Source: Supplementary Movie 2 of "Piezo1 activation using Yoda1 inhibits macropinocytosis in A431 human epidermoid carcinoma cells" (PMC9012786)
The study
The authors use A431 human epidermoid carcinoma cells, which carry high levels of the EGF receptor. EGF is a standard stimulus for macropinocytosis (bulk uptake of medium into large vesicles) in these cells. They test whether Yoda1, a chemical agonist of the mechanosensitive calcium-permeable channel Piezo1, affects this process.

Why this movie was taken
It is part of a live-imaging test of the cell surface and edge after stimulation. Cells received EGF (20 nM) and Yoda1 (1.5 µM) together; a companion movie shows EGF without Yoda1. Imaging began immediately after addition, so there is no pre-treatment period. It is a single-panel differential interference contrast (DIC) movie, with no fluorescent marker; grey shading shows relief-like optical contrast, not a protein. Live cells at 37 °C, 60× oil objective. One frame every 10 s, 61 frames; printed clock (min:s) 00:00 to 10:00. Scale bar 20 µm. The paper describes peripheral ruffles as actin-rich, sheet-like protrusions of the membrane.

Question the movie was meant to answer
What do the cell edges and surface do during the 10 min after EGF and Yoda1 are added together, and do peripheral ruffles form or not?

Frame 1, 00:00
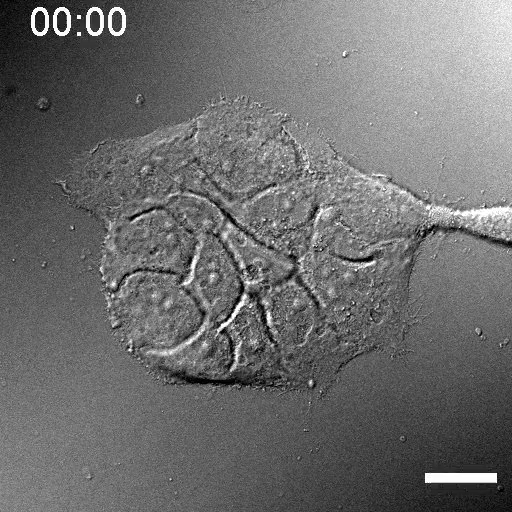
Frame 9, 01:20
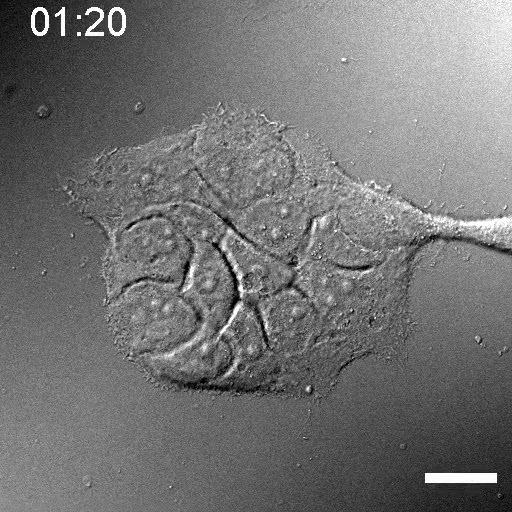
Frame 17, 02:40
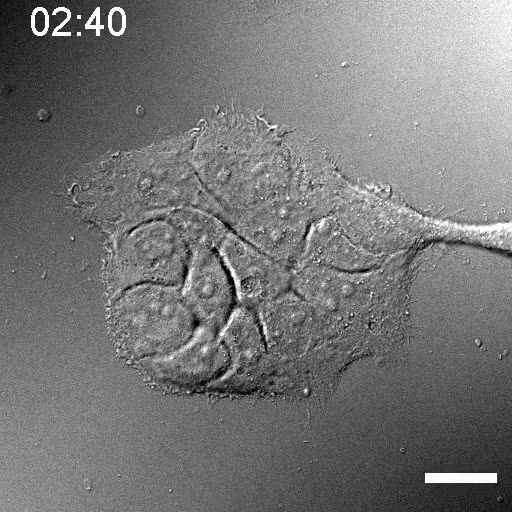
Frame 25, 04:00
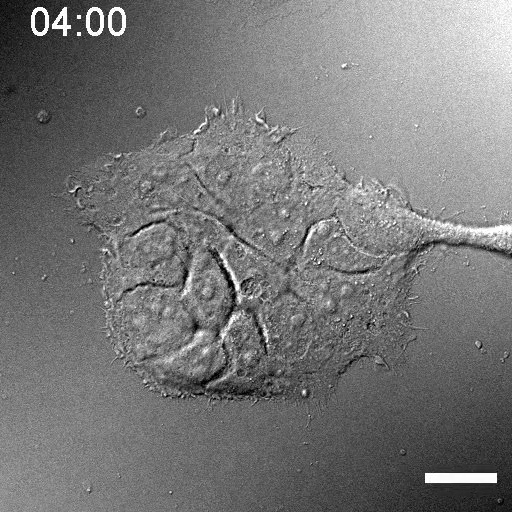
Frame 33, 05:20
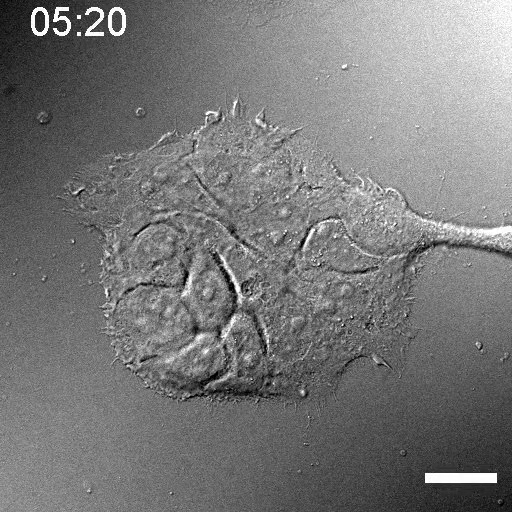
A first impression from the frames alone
A particle on the lower margin is carried steadily sideways, reporting movement of an edge that looks quiet. Seen: the particle shifts gradually toward the lower-left cells by roughly 3.5 µm over ten minutes, about 0.35 µm/min by eye. Isolated debris on the substrate shows a small common vertical drift but almost no sideways shift. The notes call this margin stable because its outline holds. Inference: the particle may be attached to the cell surface or a fibre and report cortical flow, or the whole margin may be shearing toward the lower-left cluster. A margin could thus flow without protruding.

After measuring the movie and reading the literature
Speck rides inward with the moving cell edge
One speck on the edge of one cell island moves about 4 micrometres inward and sideways in ten minutes along with the cell texture around it, as expected from the slow inward flow of the cell edge, which was seen in all four movies, two of them without the Piezo1 drug.

What cannot be settled comes first: this is one particle in one island, filmed by DIC without an actin label, inhibitor or pre-treatment period. The cause of the motion is untested, and particle and texture do not clearly share step-to-step fluctuations (correlations -0.54 to 0.46).

The motion itself is real. Four specks on the glass, one of them directly below the particle, give a stage drift removable to better than 0.2 px. Against them the particle goes 3.4 µm left and also 2.1 µm inward, 4.0 µm in total, on a directed path. The first reader saw the sideways part; stage drift hid the inward part, which nearly stops after seven minutes.

The particle does not travel alone. With it masked out, 21 of 22 overlapping texture windows within 11 µm move left and 20 of 22 inward. A half-ring around it sums to 1.7-2.35 µm left and 2.1-2.5 µm inward, so the particle is somewhat faster sideways; a glass speck gives about 0.1 µm by the same measure. The premise of a quiet edge is half right. The straight margin to the left keeps its outline within 1.0 µm in 9 of 9 usable columns while its texture slides left in 15 of 15 windows. On the other side the concave edge withdraws in 4 of 4 rows, by 2.6-9.3 µm measured horizontally.

The same analysis gives inward peripheral flow in 4 of 4 movies, one island each: median 0.18 µm/min with EGF and Yoda1, 0.31 with EGF alone, 0.26 with TRAM-34 added, 0.27 with TRAM-34 and ionomycin. Two of these lack Yoda1, so Yoda1 is not required. This movie has the lowest value, but one island each cannot rank conditions, and the drift reference is weaker in Movies 1 and 3. A second marginal particle, in Movie 4, also goes in with its retracting tongue of cell.

By inference, the periphery's ordinary inward flow and retraction carry something attached to or just inside the cell. Active transport of a granule is the main rival.

The source-paper passages, Figures 3 and 5 and supplement text I examined do not mention the particle or the flow; Figure 3 enlarges the opposite margin. The principle is established: beads ride rearward with actin (PMC5299216), and lamellum features flow at 0.05-2.5 µm/min (PMC2535565). Yoda1-driven edge retraction is known in keratinocytes (PMC8577841).

What is left is small: in this one island, scarce ruffles under Yoda1 did not mean absent inward flow.

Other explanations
1) Stage drift or registration: excluded; double dot below moves under 1 px in x, residual under 0.2 px. 0.01.
2) Loose debris sliding, rolling or pushed by fluid: path directed, texture moves the same way, 9 of 10 substrate specks agree and the one that moves went only 2.4 px. 0.04.
3) Independent transport of an internal granule: favoured by the particle being faster sideways than the texture (3.39 against 1.7-2.35 µm) and by weak step correlations; against, direction and inward distance match, and PIV sums shrink with lag, which suggests underestimation. 0.10.
4) Flow caused specifically by Yoda1: not supported; inward flow is present in 2 of 2 movies without Yoda1 (Movies 1 and 4), and this Yoda1 movie has the lowest median (0.18 against 0.26-0.31 µm/min). A slowing by Yoda1 cannot be excluded or claimed with one island each. 0.05 as an addition to the best explanation.
5) Margin flowing while its outline stays quiet (the reader's idea): seen along the straight lower edge (15 of 15 texture windows left, 9 of 9 usable outline columns within 1.0 µm), but incomplete at the particle's own corner, which withdraws.

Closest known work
Nearest: PMC5299216 (opened): beads stuck to 3T3 lamellipodia go rearward at the speed of actin (about 46 nm/s = 2.8 µm/min). Same principle; faster, lamellipodial, with actin label and inhibitors.
PMC2535565 (opened): lamellum flow seen by phase-contrast features, 0.05-2.5 µm/min, a range that includes our 0.2-0.4 µm/min. Other cells, no EGF or Yoda1.
PMC8577841 (opened): 4 µM Yoda1 increases Piezo1-dependent edge retraction of keratinocytes by DIC. Same drug and edge behaviour; no particle, no EGF.
PMC2518865 (opened): particles on HeLa and HaCaT protrusions move to the cell body at about 2 µm/min.
Left as new: only that this flow is seen in one ruffle-suppressed A431 island under EGF+Yoda1, with edge-parallel texture motion on one straight margin.

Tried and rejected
Drift artefact: rejected. Shared step-to-step fluctuation of particle and texture: not supported, -0.54 to 0.46. Yoda1-specific flow: not supported. Whole-island shrinkage: area unchanged in the main movie (7108 to 7087 µm²), though Movie 4 shrinks (7220 to 6131 µm²).
Results against or weakening the reading: the particle outruns the texture sideways; deeper windows (14-25 µm from the edge) are only 66-78% inward; Movie 1 has a non-zero sideways component (median -0.09, 28% positive), and its ruffles move inward themselves, which may add to the flow measured there; in Movie 3 only 5 of 11 debris specks agreed as drift reference and in Movie 1 only 4 specks were available; other marginal specks tried in Movie 4 tracked poorly (minimum correlation 0.33-0.39) and are not used. Edge detector: column x 302 reads the double dot, x 218 and 290 jump by several px or more (net +0.51 and +1.25 µm), all dropped.

